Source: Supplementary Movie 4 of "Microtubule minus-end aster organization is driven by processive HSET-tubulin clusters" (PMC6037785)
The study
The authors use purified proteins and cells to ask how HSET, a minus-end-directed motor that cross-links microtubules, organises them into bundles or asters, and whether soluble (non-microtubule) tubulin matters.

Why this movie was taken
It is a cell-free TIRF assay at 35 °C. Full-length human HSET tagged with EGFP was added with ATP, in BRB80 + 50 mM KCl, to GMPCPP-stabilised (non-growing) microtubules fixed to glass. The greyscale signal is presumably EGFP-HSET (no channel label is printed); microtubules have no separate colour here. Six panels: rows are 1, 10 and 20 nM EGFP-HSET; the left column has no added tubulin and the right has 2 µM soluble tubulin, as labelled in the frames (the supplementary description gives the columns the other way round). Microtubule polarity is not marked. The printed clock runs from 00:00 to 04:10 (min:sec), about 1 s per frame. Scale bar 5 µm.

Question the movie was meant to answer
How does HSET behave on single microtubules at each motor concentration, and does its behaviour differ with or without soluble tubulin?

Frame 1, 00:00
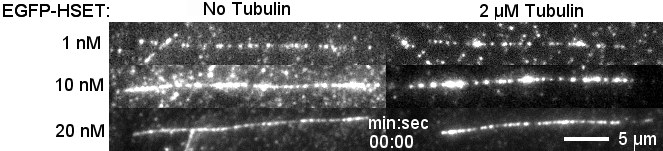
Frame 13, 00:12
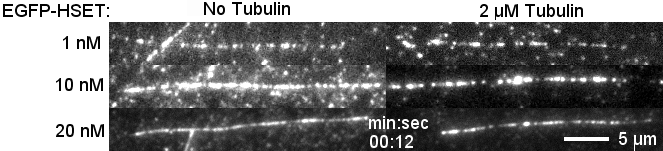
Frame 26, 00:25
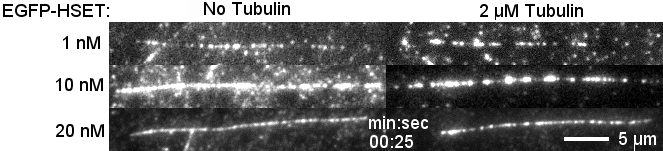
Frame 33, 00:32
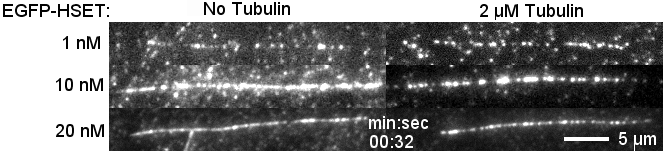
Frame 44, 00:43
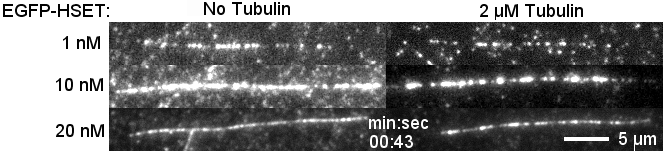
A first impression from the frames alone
Directed runs appear between 1 and 10 nM motor although tubulin is constant. Seen: no run could be followed at 1 nM with tubulin, even though bright groups form there, while 10 and 20 nM both show one-way runs. So tubulin alone is not sufficient here. The tubulin:motor ratio falls from 2000:1 to 200:1 to 100:1 by arithmetic. Inference: if tubulin bridges motor tails, a large excess could cap each motor separately, as excess linker does in other cross-linking reactions, so the threshold may depend on the ratio rather than on motor concentration alone. Rarity of runs at 1 nM and one microtubule per condition are simpler alternatives.

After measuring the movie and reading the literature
Few motor runs at low motor: already plotted
With the same amount of free tubulin, one-way motor runs are plain on the filaments shown at 10 and 20 nM HSET and not detected on the one shown at 1 nM; the paper already plots this, and reports 139 moving particles at 1 nM motor with a tenfold larger tubulin excess.

The test that would decide the first reader's idea, a two-way titration of run frequency against motor and tubulin, cannot be run from these movies. Here tubulin:motor ratio and motor concentration change together, on one filament per condition.

HSET is a minus-end-directed kinesin that only diffuses when alone. The paper's point is that free tubulin gathers several HSET molecules into clusters that walk. The reader saw no walking at 1 nM with 2 µM tubulin, and proposed that a large tubulin excess might cap motors singly.

The observation holds for this movie: one-way runs on 2 of 2 filaments at 10 and 20 nM with tubulin, none detected on the 1 at 1 nM. Space-time correlation is one-sided at 20 nM (0.217 left, -0.002 right) and 10 nM (0.145, -0.010), and symmetric at 1 nM (0.016, 0.018). The method finds known runs: 49 leftward and 0 rightward segments in Movie 7, and 40 of 40 bright synthetic runs in the 1 nM panel. It found only 24 of 40 as faint as a typical spot. A shorter, 12-s detector leaned left at 1 nM (47 vs 26; 44 vs 32 without tubulin), so brief or dim runs are not excluded. Bright peaks at 1 nM are about as common without tubulin (14.5%) as with it (16.8%), so they are no sign of stalled tubulin clusters.

The interpretation is not supported. Fig. 2e already plots this dependence, with a small non-zero rate at 1 nM. From my graph reading, 1.4-1.9 runs would be expected on this filament, so none has a chance of about 0.15-0.24 (inference). The rates rise about in proportion to motor from 1 to 10 nM and more steeply from 10 to 20 nM, which the authors call cooperative. One of the reader's own refuting outcomes, runs at 1 nM in proportion to motor, is approximately met.

The paper also reports 139 moving particles at 1 nM HSET with 20 µM tubulin, ten times the ratio said to block runs, averaging about three times single-motor brightness, against 3.8 times at 200:1. Capped motors should be single and should not walk. That distribution is broad and overlaps single motors, and no frequency per length and time is given, so a modest effect of excess tubulin on frequency stays open. Clustering as the cause is the paper's evidence and is supported by QDot runs at 1 nM; this movie alone does not show it.

The nearest other paper opened, on HSET with IFT52/70, found more runs as partner:motor ratio rose at sub-nanomolar motor. Nothing in the observation is left as new.

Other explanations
Excess-linker capping (hook effect) setting the threshold: about 4%. For: ratio and motor are confounded here; Fig. 2g shows a 1 nM run at 100:1. Against: at 20,000:1, ten times the 2000:1 said to block runs, 139 moving particles averaged about 3 times single-motor brightness (90 vs 30), compared with 3.8 times at 200:1 (103 vs 27). Counter-evidence to weigh: the moving distribution is broad and overlaps the single-motor range, and its mean is slightly lower at 20,000:1; no run frequency is given there.
Detection failure at 1 nM: about 6% as main cause. Bright runs would be seen (40/40 injected), faint ones only 24/40 or 3/40, and the 12-s detector leaned left.
Bright groups at 1 nM are stalled tubulin clusters: unlikely, as they are about as frequent without tubulin (16.8% vs 14.5% bright peaks).

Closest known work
PMC6037785 (opened): the source; same observation, plotted from N >= 10 movies per condition, plus moving particles at 20,000:1. Nothing in the observation is left as new.
PMC13265731 (opened, passages): nearest other work. HSET at 0.18-0.5 nM made processive by IFT52/70 through oligomerisation; raising partner:motor from 2:3 to 2:1 increased runs, and 137 events were scored in the 0.5 nM HSET-alone control. Differs: another partner, far lower ratio.
PMC5556679 (opened, passages): general hook-effect theory; cooperativity protects against it; not motors.
PMC13159102 (not opened, abstract opening only): HSET co-condenses with and transports CDK5RAP2.

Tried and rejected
First injection test rejected: threshold below noise; its detector also gave 37 vs 24 (left vs right, >=1.2) at 1 nM + tubulin and 35 vs 27 at 1 nM without, so the lean is not specific to tubulin. Repeated with a threshold above both directions of the real panel. Polynomial ridge bent at the end of the 20 nM panel; replaced by dynamic-path tracing. Counting runs at 10 nM by detector is approximate (10 mirror hits). Movie 5's EGFP channel was too crowded and fading to follow runs; Cy5 used instead.

